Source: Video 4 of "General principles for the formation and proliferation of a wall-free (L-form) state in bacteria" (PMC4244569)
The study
The authors block synthesis of the precursor of the peptidoglycan cell wall in several bacterial species, by drugs or by gene deletion, keep the cells in osmoprotective sucrose medium, and examine the wall-free cells.

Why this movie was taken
It is one of two time lapse examples of the Gram-negative Escherichia coli in the L-form state. The strain is RM345, in which the chromosomal murA gene, needed for an early step of wall precursor synthesis, is deleted. Cells lie on a thin agarose film of nutrient medium mixed with osmoprotective L-form supporting medium; the methods say the film also contained fosfomycin, a MurA inhibitor. Single panel, phase contrast, no fluorescent marker: grey level reflects optical density, with dense material usually dark and bright halos an optical effect. One image every 5 min, 47 frames; printed clock runs from 0 to 230 min. Scale bar 3 µm. No structures are labelled.

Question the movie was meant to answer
What happens to the size, shape and number of E. coli cells over time when they have no cell wall?

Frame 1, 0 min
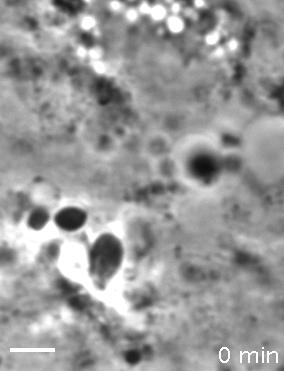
Escherichia coli normally holds its rod shape, about 1 µm wide, with a thin peptidoglycan layer between its inner and outer membranes. This layer resists turgor, and new wall is built inward as the FtsZ-based machinery divides the cell. MurA catalyses the first committed step of precursor synthesis. With murA deleted and fosfomycin blocking any remaining MurA activity, these cells should make essentially no new wall. Sucrose outside offsets the osmotic pressure that would otherwise burst them, leaving membranes and cytoplasm to set their form. The experiment asks whether such cells can still grow, and whether they can multiply without wall-guided division.

At the start, the cells have lost the rod shape. The largest phase-dark cell is a pear-shaped body roughly 2 by 3.5 µm, narrowing at one end, and near it lie an oval cell and a smaller rounded one. Their dark interiors indicate dense, retained cytoplasm, so they are probably intact. The large cell is paler toward its narrow end, perhaps because it is thinner there or contains a vacuole or widened periplasm. Another dark, round body farther away is out of focus. The faint spheres and granular material around them are probably vesicles and remains of lysed cells. One frame cannot show whether the neighbours are siblings or whether the taper is an early stage of division.

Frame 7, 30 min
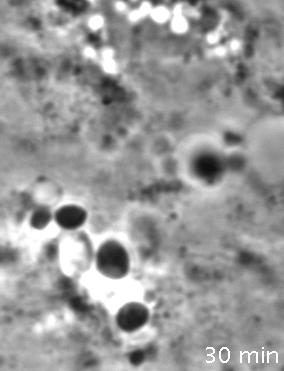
The large wall-free cell has divided by pushing out part of its own body, which settles the earlier question: its taper was the start of this division. Over the first 15 min the narrow end lengthened into a bent lobe. By 20 min cytoplasm filled two bulges joined by a thin neck, and by 25 min they were separate, rounding bodies. The daughters are slightly unequal, about 2.2 by 2.6 µm and 2.2 by 1.9 µm, and both stay dark, so both membranes probably resealed without major leakage. The lobe darkened as it rounded, so its earlier paleness was probably thinness rather than a vacuole.

An off-centre, irregular outgrowth does not resemble wall-guided division at mid-cell. In Bacillus L-forms, excess membrane relative to volume drives such shape changes without FtsZ; the same probably applies here, though this movie cannot exclude FtsZ. Rounding suggests membrane tension took over after the neck broke. The two neighbouring cells barely changed, so division is not synchronous.

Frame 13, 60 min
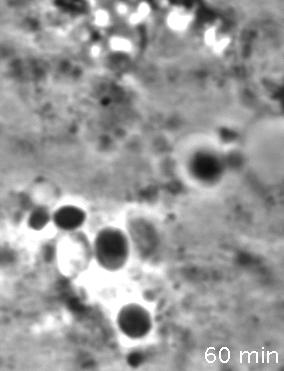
Both daughters are now growing without dividing again, showing that these wall-free cells can keep adding cytoplasm and membrane after they separate. The larger daughter has gone from about 2.2 by 2.6 µm to 2.3 by 2.9 µm. The smaller has grown to about 2.3 µm across and become nearly round. Both stay dark, so the outlines have probably enlarged through biosynthesis rather than simple osmotic swelling, which would dilute the contents, though phase contrast cannot measure mass.

The smooth, rounded outlines suggest that volume and surface are increasing roughly in step. In Bacillus L-forms, excess surface is needed before a cell can deform and divide, so these cells are probably not yet there. The larger daughter has drifted away from its sister, so no tether appears to hold them. Its paler end, facing the sister, could be thinner cytoplasm or widened periplasm.

The oval neighbour and its small companion have not measurably grown, suggesting they are dormant or damaged even though they remain dense.

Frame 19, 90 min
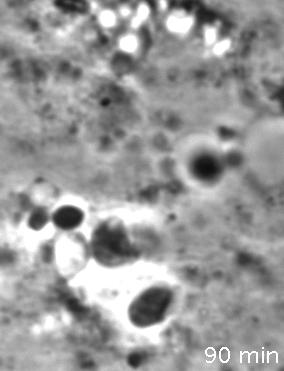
Both daughters have now left the rounded state and begun deforming, as expected if their surface has outgrown what their volume needs. Neither has divided. The smaller daughter was still round at 65 min. By 70 min it had put out ragged projections on one side, but by 80 min these had merged into a broad, smoother lobe, leaving an oblong cell about 2.3 by 3.3 µm. The projections were probably flexible membrane that filled with cytoplasm, although contact or fusion with the small vesicles beside it could have contributed.

The larger daughter changed more gradually, becoming mottled from about 75 min. By 90 min it has extended a pointed, dark protrusion toward the faint body beside it, while a pale pocket indents its cytoplasm at the end away from its sister. That pocket could be widened periplasm, a vacuole or thin cytoplasm; early damage is also possible, though most of the cell remains dark.

The oval neighbour and its companion remain unchanged, so the deformation is probably linked to growth rather than a shared osmotic shift.

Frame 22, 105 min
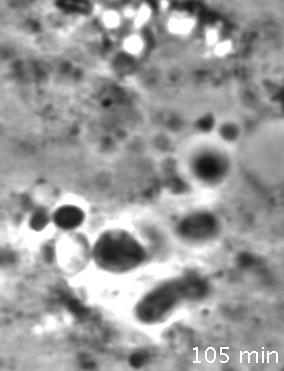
The larger daughter has divided again, about 75 min after it formed, so wall-free growth and division can repeat. Its pointed protrusion became a dark bud on a thin neck by 95 min. By 100 min a separate dark body lay beyond the parent, and by 105 min it was oval, about 2.8 by 1.7 µm, and more than 5 µm away. Despite the 5 min gaps, this body is almost certainly the bud. Its outline keeps widening after it has separated, from about 2.6 to 3.7 µm² between 100 and 105 min, so cytoplasm arriving through the neck cannot explain all of this. Flattening or a focus change is more likely, and swelling of a fragile cell is possible. The parent keeps its dense cytoplasm and the pale pocket shrinks, making the early damage I considered less likely.

The smaller daughter tapered by 95 min, then extended a pale arm that has thickened and darkened into a terminal lobe. The cell is now about 5 µm long, slightly pinched but still continuous. This repeats the first division's extrusion and filling, and again suggests that excess membrane probably drives the deformation. The oval neighbour remains inactive.

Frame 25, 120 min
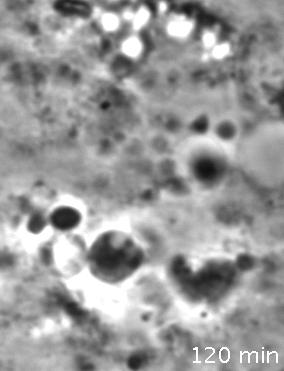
The newest daughter has probably lysed, so wall-free multiplication here comes with losses. Between 105 and 110 min this separated cell lost its dark, compact body, leaving a diffuse grey patch nearly 2 µm from its last position, where none lay before. Membrane rupture and loss of cytoplasm would explain this. Drift out of focus is possible. Fusion with the cell below is unlikely, because that cell's area rises by less than 1 µm² while nearly 4 µm² disappeared.

That cell, the smaller daughter from the first division, has not divided at its pinch. Its waist filled by 110 min, and by 115 min it had become a broad, notched body with a short arm, so a constriction can reverse while cytoplasm remains continuous. Without a rigid wall, it probably redistributes excess membrane freely.

The parent mainly rounds up, from about 3.6 by 2.7 to 3.7 by 3.3 µm, and its outlined area grows only about a tenth. Its pale pocket has reopened, weakening my reassurance at 105 min: a vacuole or expanding periplasm may contribute to this enlargement alongside growth. The oval neighbour remains inactive.

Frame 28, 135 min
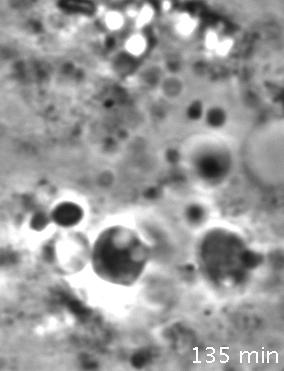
The smaller daughter from the first division has now shed its short arm, so it can divide very unequally even after its earlier pinch relaxed. By 125 min the arm is a dark, round body about 1.3 µm across, with a tiny bead between it and the parent. By 130 min the body has moved clear and the bead stays behind. A bead at the broken neck suggests a thin membrane tube that pinched under its own tension, probably without a division machine. Phase contrast cannot show whether so small a product received a chromosome, so it may not be viable.

The parent lost its notch and rounded to about 3.3 by 4 µm, but its interior looks paler, so swelling or a focus change may contribute. A small bright indentation appears in its margin from about 130 min. The dark knob on its far side is not a new bud: a dark body lay at that place well before the cell reached it, and the cell has come into contact with it.

The larger daughter now has two sharply rounded pale pockets, favouring vacuoles or enclosed periplasm over thin cytoplasm. The oval neighbour remains inactive.

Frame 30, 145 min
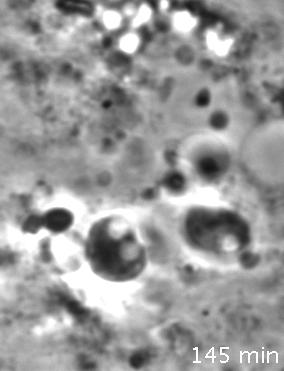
The smaller first-division daughter, parent of the recent small bud, has become mobile and elongated again, so its rounding did not end its shape changes. By 140 min it is an oblique oval that has moved toward the space left by the bud; by 145 min it is a bean of about 4.3 by 3 µm with a shallow dent. Surplus membrane probably still permits this, though flow in the thin film may have helped. Its dark rim returns, making dilution by swelling a less likely cause of the paleness at 135 min.

The dark body on its far side stays in place while the cell pulls away, as expected for an object that was already there and only touched it. The shed bud remains dense, has drifted more than 2 µm, and now lies beside another small body.

The bright indentation at the cell's margin at 135 min is still at the very edge at 140 min, and by 145 min it is a round pocket about 1 µm wide lying further inside. Folding of the surface around medium would explain this sequence, though local widening of the periplasm could look the same. The larger daughter also grows, to about 3.9 by 4.4 µm, and its two pockets enlarge, so part of the size increase is probably vacuole or enclosed periplasm rather than cytoplasm.

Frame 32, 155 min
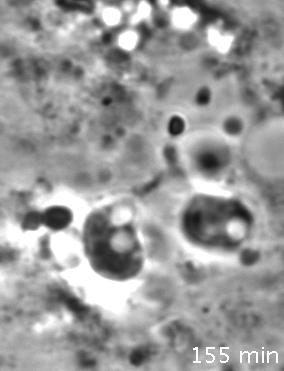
Both large wall-free cells keep enlarging without dividing, and their pale compartments contribute to that growth. The larger daughter has lengthened to about 3.9 by 5 µm. Its outer pocket now bulges at the end of the cell under only a thin grey rim, which fits widened periplasm beneath the outer membrane, although a peripheral vacuole would look similar. The smaller daughter has lost its dent and become a fuller, blunt oval, about 4.5 by 3.5 µm. Its pocket is larger, and a second pale patch is appearing, so volume is probably catching up with surface and leaving less slack membrane for budding.

The shed bud stayed put until 150 min, when a beaded strand touched it. By 155 min that place is empty, and a similar-sized dense oval lies about 3.5 µm away. This is probably the same bud carried by flow after breaking free, leaving the strand behind; lysis and arrival of another body remain possible. The oval neighbour remains inactive.

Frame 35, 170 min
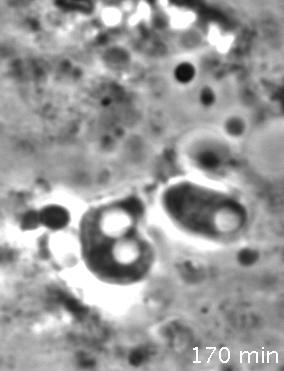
The two large wall-free cells are deforming again, so their filling out at 155 min did not use up their slack membrane for long. The smaller daughter stays a blunt oval through 165 min, then by 170 min stretches toward its sister into an oblique body about 5.7 by 3 µm. It becomes narrower as it lengthens, so this is mostly redistribution of existing volume rather than a burst of growth. Its second pale patch fades, while its main pocket widens to about 2 µm.

The larger daughter reaches about 4.8 by 5.7 µm. Cytoplasm fills the rim around its outer pocket by 165 min and gathers into a dark corner lobe by 170 min, possibly a new bud. That makes a vacuole-like compartment more likely than the end-of-cell periplasm I favoured at 155 min, though enclosed periplasm remains possible.

The likely shed bud rounds up at about 1.3 µm and drifts farther away, still dense, so its membrane is probably intact. The oval neighbour remains inactive.

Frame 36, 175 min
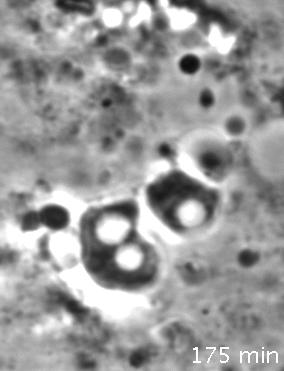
The smaller daughter has given up its elongated form within 5 min without dividing, so the stretch at 170 min was another reversible deformation rather than a committed division. It shortens from about 5.7 by 3 µm to an angular body of about 4.7 by 4.2 µm and moves roughly 1.5 µm toward its sister. Its cytoplasm stays dense, so the membrane is probably intact and existing volume has mostly been redistributed. The corners and nearly straight sides show that it is not under the even tension that would round it up. Slack membrane is probably being moulded by the faint round body beside it, by the film, or by flow. Its pocket keeps a round outline and now contrasts more strongly, as expected for a separate fluid-filled compartment, although focus may contribute.

The larger daughter's corner lobe has flattened into a broad shoulder still joined to the cell, so the possible bud has not formed. Its outer pocket widens slightly. The likely shed bud remains dense, and the oval neighbour inactive.

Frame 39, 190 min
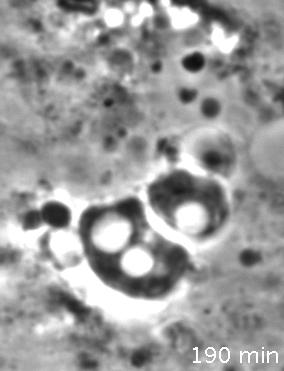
The larger daughter is spreading along its sister's flank, enlarging and deforming at once without dividing. The half beyond its inner pocket swells into a broad lobe, quickest in the last 10 min, and the cell lengthens by nearly 2 µm, to about 8 µm, while staying mostly dark. The pockets explain only part of this: the outer one reaches about 2.4 µm and the inner about 2.1 µm. The dark area outside them widens by about 40% in 15 min, faster than these cells have been growing, so flattening as it spreads probably adds to continued synthesis.

At 185 min a cleft cut into the side facing the sister, between the dark corner and the new lobe. By 190 min cytoplasm had largely closed it, leaving a small bright spot inside the edge. The folding surface may have trapped medium there, a possible origin for the larger pockets, though a thin patch of cytoplasm would look similar.

The smaller daughter broadens to about 5.4 by 4.8 µm and loses most of its corners as its pocket widens slightly. Its mottled, paler cytoplasm could reflect thinning or focus. The likely shed bud stays dense but has not measurably grown since 165 min. The oval neighbour remains inactive.

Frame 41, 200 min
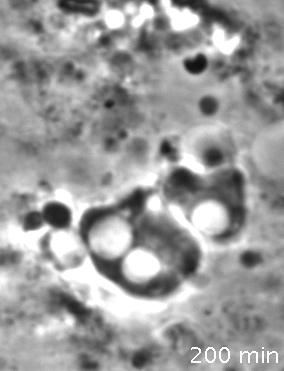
The two large wall-free cells are becoming more lobed as they enlarge, but neither divides. In the larger daughter, the cleft I described as largely closed at 190 min reopens widely by 195 min, so that closure was partial or temporary and the bright spot was probably not sealed-off medium. By 200 min its corner lobe is a tapered arm reaching toward the sister, while the broad lobe swells; the cell is now about 8.4 µm long. A round bright spot about 1 µm wide now sits between arm and lobe. Folding could still be enclosing medium here, but it may be an open gap. The lobe's paler cytoplasm suggests thinning or dilution, with focus another possibility.

The smaller daughter shifts about 1.5 µm away and develops a broad notch beside the faint round body, separating a dark lobe from the pocket-bearing part. Slack membrane probably permits this, perhaps with contact shaping it. All the large pockets widen slightly.

The likely shed bud stays dense but becomes indented; the oval neighbour remains inactive.

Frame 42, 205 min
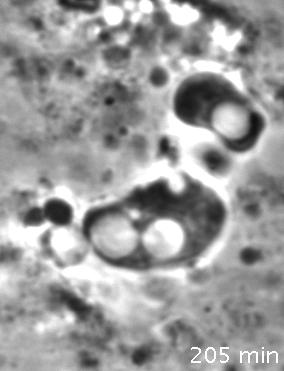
The smaller daughter has broken from its sister's flank and moved about 6 µm past the faint round body, still undivided. Its notched form becomes a smooth bean about 7 by 4 µm, with dense cytoplasm at one end and its pocket toward the other. Dark cytoplasm returns in both large cells, making lasting dilution less likely than thinning or focus for their earlier paleness. Flow or pushing by the growing sister probably moved it; motility cannot be excluded.

The larger daughter's broad lobe swings into the vacated space, and its arm thickens and merges into the body, now about 9.8 by 6 µm. The bright spot between arm and lobe appears as a narrow notch opening outward, so at 200 min it was probably an open gap, not enclosed medium. A smaller bright spot deeper inside could be a new vacuole. Both large pockets widen slightly.

The likely shed bud is no longer visible where the smaller daughter arrived. The round body now beside that cell is too pale to be the bud and is probably a nearby vesicle pushed aside, so displacement, lysis, overlap or fusion of the bud all remain possible. The oval neighbour remains inactive.

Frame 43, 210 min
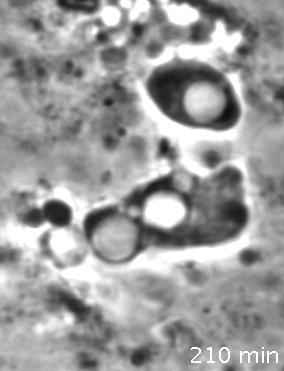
The larger daughter is stretching into distinct lobes while staying continuous. It lengthens from about 9.8 to 11.2 µm and narrows between its outer pocket and the rest of the body, so much of this is probably redistributed volume. Its inner pocket moves about 1.8 µm toward the flank, showing how freely the contents shift without a wall. The broad lobe pushes out a blunt knob beside the faint round body, where contact may shape it. The waist could precede division, but earlier constrictions here reversed.

The notch is now a rounded grey compartment, nearly 1 µm wide, with a faint outer rim. This revives the idea I doubted at 200 and 205 min: the folding surface may be enclosing medium and so making a vacuole. A vesicle lodged in the notch could look similar.

The smaller daughter moves nearly 2 µm onward, sliding sideways and slightly farther from its sister, and fills out into a pointed oval. Cytoplasm now surrounds its slightly wider pocket, again favouring an internal vacuole. The oval neighbour remains inactive.

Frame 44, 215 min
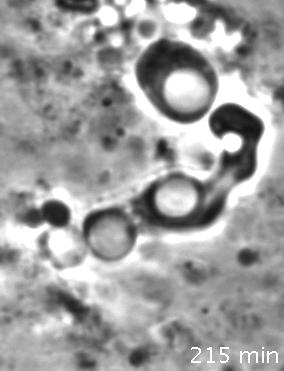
The larger daughter has reshaped dramatically within 5 min, turning its broad lobe into a narrow, hooked arm that reaches almost to its sister. The cell now extends roughly 18 µm along its bends. Such fast lengthening with narrowing is mostly redistribution of existing volume, and it needs plenty of surplus membrane. The lobe's mottled cytoplasm becomes uniformly dark in the arm, so its earlier paleness was probably thinness rather than dilution.

Two constrictions now divide the cell: a pale, streaky bridge at the arm's base and a thin link to the nearly round, pocket-bearing end. Neither is clearly severed, and earlier constrictions reversed.

The grey compartment in the notch is no longer visible, so it may have reopened or been a vesicle. The hook now curls around a bright, round space about 1.3 µm wide that seems open on one side, again consistent with folding that could enclose medium as a vacuole.

The smaller daughter rounds up and moves about 2 µm farther away. The oval neighbour remains inactive.

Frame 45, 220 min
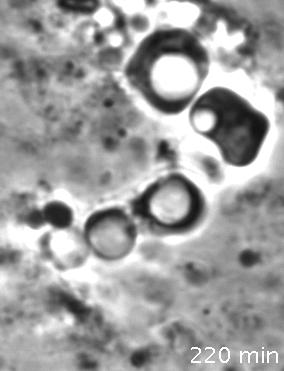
The larger daughter has divided at the pale, streaky bridge, so this constriction, unlike several earlier ones, went to completion. The arm is now a separate, compact cell about 5.6 by 4.3 µm, with a clear gap between it and the body carrying the inner pocket. Both products stay dark with smooth outlines, so their membranes probably resealed quickly. As in the first division, the extruded part shortens and thickens once freed, probably because membrane tension pulls it in.

The hook has closed around the bright space, which is now a round pocket about 1.2 µm wide behind a thin, apparently complete rim. This is the best evidence so far in this cell that folding traps medium to form a vacuole, although a tight overlap could look similar.

The pocket-bearing body rounds up but keeps a dark point against the round end piece, so whether those two have separated is unclear. The smaller daughter becomes angular and shifts slightly away from the new cell. The oval neighbour remains inactive.

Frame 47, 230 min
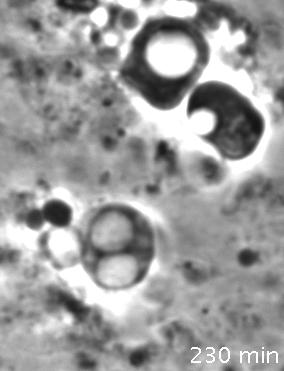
The pocket-bearing body and the round end piece have become one cell, so the last uncertain constriction did not finish. They still meet at the dark point at 225 min, but by 230 min form a single rounded cell about 4.8 by 5.8 µm. A surviving link probably widened as membrane tension rounded the cell; fusion after separation is possible. The two pockets stay separate, with cytoplasm between them, so they are probably distinct vacuoles. The cytoplasm looks paler, perhaps from thinning, dilution or early leakage.

The hook's pocket opens outward by 225 min and remains a notch, so my 220 min evidence for trapped medium was too strong, though halo may hide a thin rim. This cell also pushes out and retracts a blunt corner. The smaller daughter's vacuole widens slightly, to about 3.1 µm.

One active founder has thus yielded three large surviving cells through irregular growth and division, despite loss and reversal. The oval neighbour never grew.

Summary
Without wall synthesis, this E. coli lineage grew and multiplied by irregular membrane deformation. Surface probably outgrew volume, letting the cells bend, bud and pinch; membrane tension then rounded the products. This movie does not test FtsZ, but E. coli L-forms have been made with ftsZ deleted, so the machinery is not essential to this mode (PMC5390494).

The founder, about 2 by 3.5 µm, extruded a lobe and split into two unequal cells by 25 min. Both grew. The larger daughter released a bud by 100 min, but this probably lysed by 110 min. The smaller shed a 1.3 µm bud at 120–130 min; the dense body that was probably this bud showed no measurable growth from 165 to 190 min and was no longer visible by 205 min. Pale, probably vacuolar compartments expanded in the larger daughter from about 115 min and in the smaller from about 135 min, while both kept growing and deforming. At 215 min the larger daughter stretched to about 18 µm with a hooked arm, which separated by 220 min. By 230 min three large cells remained, the two-pocketed one about 4.8 by 5.8 µm.

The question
Wall-free E. coli cells enlarge, lose their rod shape and constant width, and can multiply. Shape alternates between rounded, lobed, notched and elongated forms (105, 170, 205 min). Some enlargement is vacuole, but the summed area of dense cytoplasm rises from about 5 to about 43 µm², which supports real growth even if flattening adds to it. One active founder became two cells by 25 min and, after further buds and losses, three large cells by 230 min (compare 0 and 230 min). Divisions were unequal and irregularly timed, at 20–25, 95–100, 120–130 and 215–220 min.

The movie answers clearly for this lineage's size, shape and number, but only partly for E. coli generally. It shows few cells, lacks a walled control and cannot establish the mechanism or long-term viability. The study's other E. coli movie shows similar lobing, necked buds and pale compartments.

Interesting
1. Expanding internal compartments. The smaller daughter's pocket began as a bright indentation in the cell margin at about 130–140 min, was about 1 µm wide inside the cell at 145 min, and passed 3 µm by 230 min. Expansion is clear; vacuole identity is likely. The start at the margin favours surface folding, and earlier work attributes E. coli protoplast vacuoles to everted plasma membrane taken inward (PMC7264237), but widened periplasm is not excluded. Label both membranes, cytoplasm and periplasm, and add a membrane-impermeant fluid dye.

2. Reversible constriction. The smaller daughter's pinch at 105 min refilled, and the larger daughter's waist at 215 min widened into a rounded cell by 230 min. Necks may commit only below a critical width, or DNA may hold them open. Reversal is well supported for the first; refusion is possible for the second. Image membrane, nucleoid and FtsZ rapidly, with and without FtsZ depletion. This would also show whether small buds receive chromosomes.

3. A non-growing neighbour. The oval cell stayed dense for 230 min without growing, which is clear; dormancy or damage is a guess. Permeability dye, a metabolic reporter and outgrowth after fosfomycin removal and murA restoration could distinguish them.

